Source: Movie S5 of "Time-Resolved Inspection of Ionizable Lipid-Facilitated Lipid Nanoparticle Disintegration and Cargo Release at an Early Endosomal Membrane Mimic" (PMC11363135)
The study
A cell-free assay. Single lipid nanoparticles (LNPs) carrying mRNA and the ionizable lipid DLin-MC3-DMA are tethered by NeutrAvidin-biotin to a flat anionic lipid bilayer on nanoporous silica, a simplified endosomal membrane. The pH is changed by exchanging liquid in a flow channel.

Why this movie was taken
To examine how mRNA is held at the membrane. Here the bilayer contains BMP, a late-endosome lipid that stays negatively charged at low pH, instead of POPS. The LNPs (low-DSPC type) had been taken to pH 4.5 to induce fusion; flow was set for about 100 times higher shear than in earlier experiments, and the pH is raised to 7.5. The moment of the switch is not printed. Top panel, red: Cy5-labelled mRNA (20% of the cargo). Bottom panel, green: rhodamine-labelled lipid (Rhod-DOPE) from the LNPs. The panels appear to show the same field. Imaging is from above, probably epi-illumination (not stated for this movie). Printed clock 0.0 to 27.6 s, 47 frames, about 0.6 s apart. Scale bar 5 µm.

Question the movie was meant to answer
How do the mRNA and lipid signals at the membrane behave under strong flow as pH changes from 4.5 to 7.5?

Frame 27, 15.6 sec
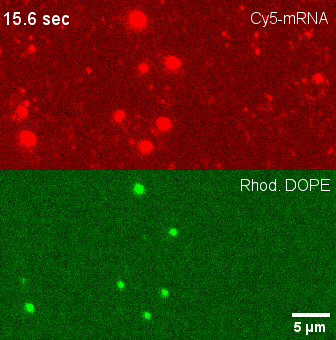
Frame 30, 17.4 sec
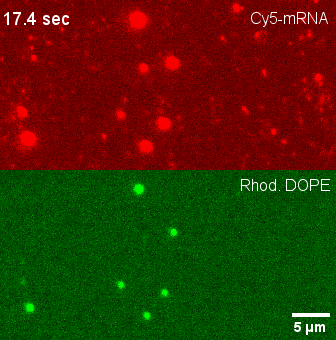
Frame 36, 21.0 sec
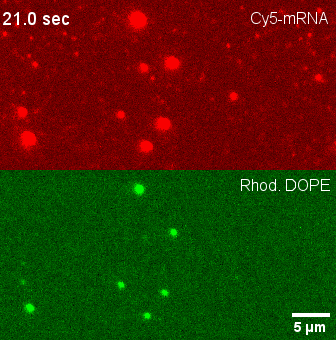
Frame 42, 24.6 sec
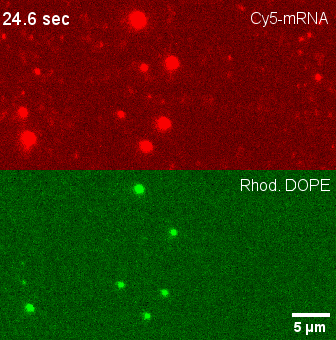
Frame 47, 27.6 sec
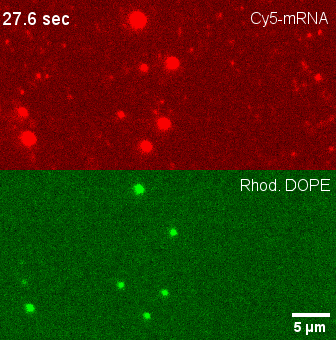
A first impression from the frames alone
Released mRNA travels in two speed classes under one flow. Seen: some mRNA creeps at about 0.2-0.7 µm/s while other cargo moves at about 3-8 µm/s in nearly the same direction, with few clear tracks between. Simple bound-or-free release would not give a long-lived creeping class. Inference: slow cargo may drag several lipid contacts through the fluid bilayer, while fast cargo rolls, hops or moves just above it. Size and height in the flow could also separate the classes. Few tracks are available and 0.6 s sampling selects what can be followed.

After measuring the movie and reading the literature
Slow and fast cargo; lipid rides with both
When the membrane-held mRNA loosens, some red spots creep with the flow while a few bright ones run about ten times faster, but 3 of 5 fast tracks clearly carry particle lipid, as does 1 of 5 creepers, so the fast cargo is not simply released mRNA and what sets the speeds stays open.

Two tests limit this finding. First, the gap between speeds is partly filled: downstream steps of 0.7-3 µm/s number 42, against about 11 by chance and 5 upstream, and a dim track runs at about 1.45 µm/s. Second, lipid does not significantly separate fast from slow (p=0.31). What sets the speeds is untested.

The motion itself is real. mRNA is static until frame 21; at frame 22 spots fall from 158 to 118 and then to about 70-80. Kymographs show long creeping lines, several starting at former mRNA clusters. Five creepers run at 0.1-0.7 µm/s for 12-25 frames, and five bright tracks at 3.3-7.2 µm/s for 2-7 frames. Unfused LNPs do not move. In the low-shear Movie S4, moving spots have no net drift in 5 of 5 clips. Among nine bright tracks the gap remains, but nine is few, and one-frame streaks suggest that still faster cargo is missed.

The label 'released mRNA' is unsafe. The rhodamine image comes about half a frame after the Cy5 image, so a runner's lipid looks displaced. Looking half a step ahead, lipid clearly travels with 3 of 5 fast tracks; one is borderline and one negative. f39 rests on one usable point. Creeper A also carries lipid (p=0.0003, lost when frames are shifted); B, D and G show none significantly, but weak lipid is not excluded; intermediate F is suggestive. Several runners are therefore probably LNPs or lipid-rich remnants.

Fig. S7's channel and flow imply a wall shear near 4000 per s. Drag on an LNP should then be 12-22 times that on an mRNA coil, enough for the speed ratio. But lipid-positive A creeps and lipid-negative f25a runs, so size alone does not fit; A's slowing and D's pauses point to changing contacts. I favour size and contacts together, at about 55%.

The paper describes lateral diffusion followed by detachment and counts survivors; the text, Fig. S7 and Fig. 3 that I read give no drift speeds or lipid-positive runners. Speed set jointly by size and tether number is known for bilayer-bound vesicles, nearest in PMC8517973 (also). New here is only the cargo and the release setting, from one movie. A practical point: 'lateral diffusion' in Movie S5 includes directed drift.

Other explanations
1. Contact number alone sets speed (closest to the reader), about 25%. For: A is slow with lipid, f25a fast without; A slows from 0.63 to 0.21 µm/s and D pauses. Against: does not by itself explain why 3 of 5 fast tracks carry lipid; contacts not measured.
2. Size alone: fast = LNP, slow = single mRNA, about 15%. For: drag ratio; 3 of 5 fast lipid-positive. Against: A, f25a, and the non-significant class comparison.
3. Bilayer or leaflet sliding under flow, about 4%. For: flow above the roughly 100 µL/min lipid-drift threshold of another channel design. Against: LNPs and pre-switch mRNA stay put; creeper speeds differ and are not synchronous.
4. Stage drift or false linking, about 1%. Against: static LNPs, shuffled, upstream and low-shear controls. Dim fast links remain untrusted.

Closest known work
Nearest: PMC8517973 (passages opened): bilayer-bound vesicles under shear fall into groups by tether number, with size and tethers jointly setting speed. Left as new: mRNA/LNP cargo, during a pH-triggered release.
PMC5036154 (passages opened): 2D flow nanometry; drift over diffusivity gives drag and size of tethered gold and vesicles. Same principle, no mRNA.
PMC6102267 (passages opened): flow force on bilayer-anchored proteins depends on height; same physics, proteins.
PMC9798854 (passages opened): same group's LNP assay with shear force below 1 fN; no strong-flow drift in the passages read.
PMC12673520 (keyword search inside it only): no drift result for the words searched.
PMC11363135 is the source.

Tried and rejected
'Runners carry lipid, creepers do not': rejected as a clean rule by a check (A positive, F suggestive, f25a negative, f30 borderline, class test p=0.31). Brightness-scaled power check: if creepers had the green/red ratio of fast lipid-positive tracks, expected values (B 1.4-6.8, D 1.1-5.3, G 1.3-6.4) overlap the noise at the low end, so weak lipid in B, D and G is not excluded. Stage drift, chance linking, uniform bilayer drift: see rivals. The half-frame lag was found by scanning f34 and recurs in f27, f30 and f39. Flow-nanometry sizing: too noisy. H was a text artefact, f23 probably hops between spots, E failed reseeding. Zeros printed as p for C and H in a check are missing values; f39 and f30 values there were superseded by the stricter masking of a check. Checks gave no usable output; a check replaced them.

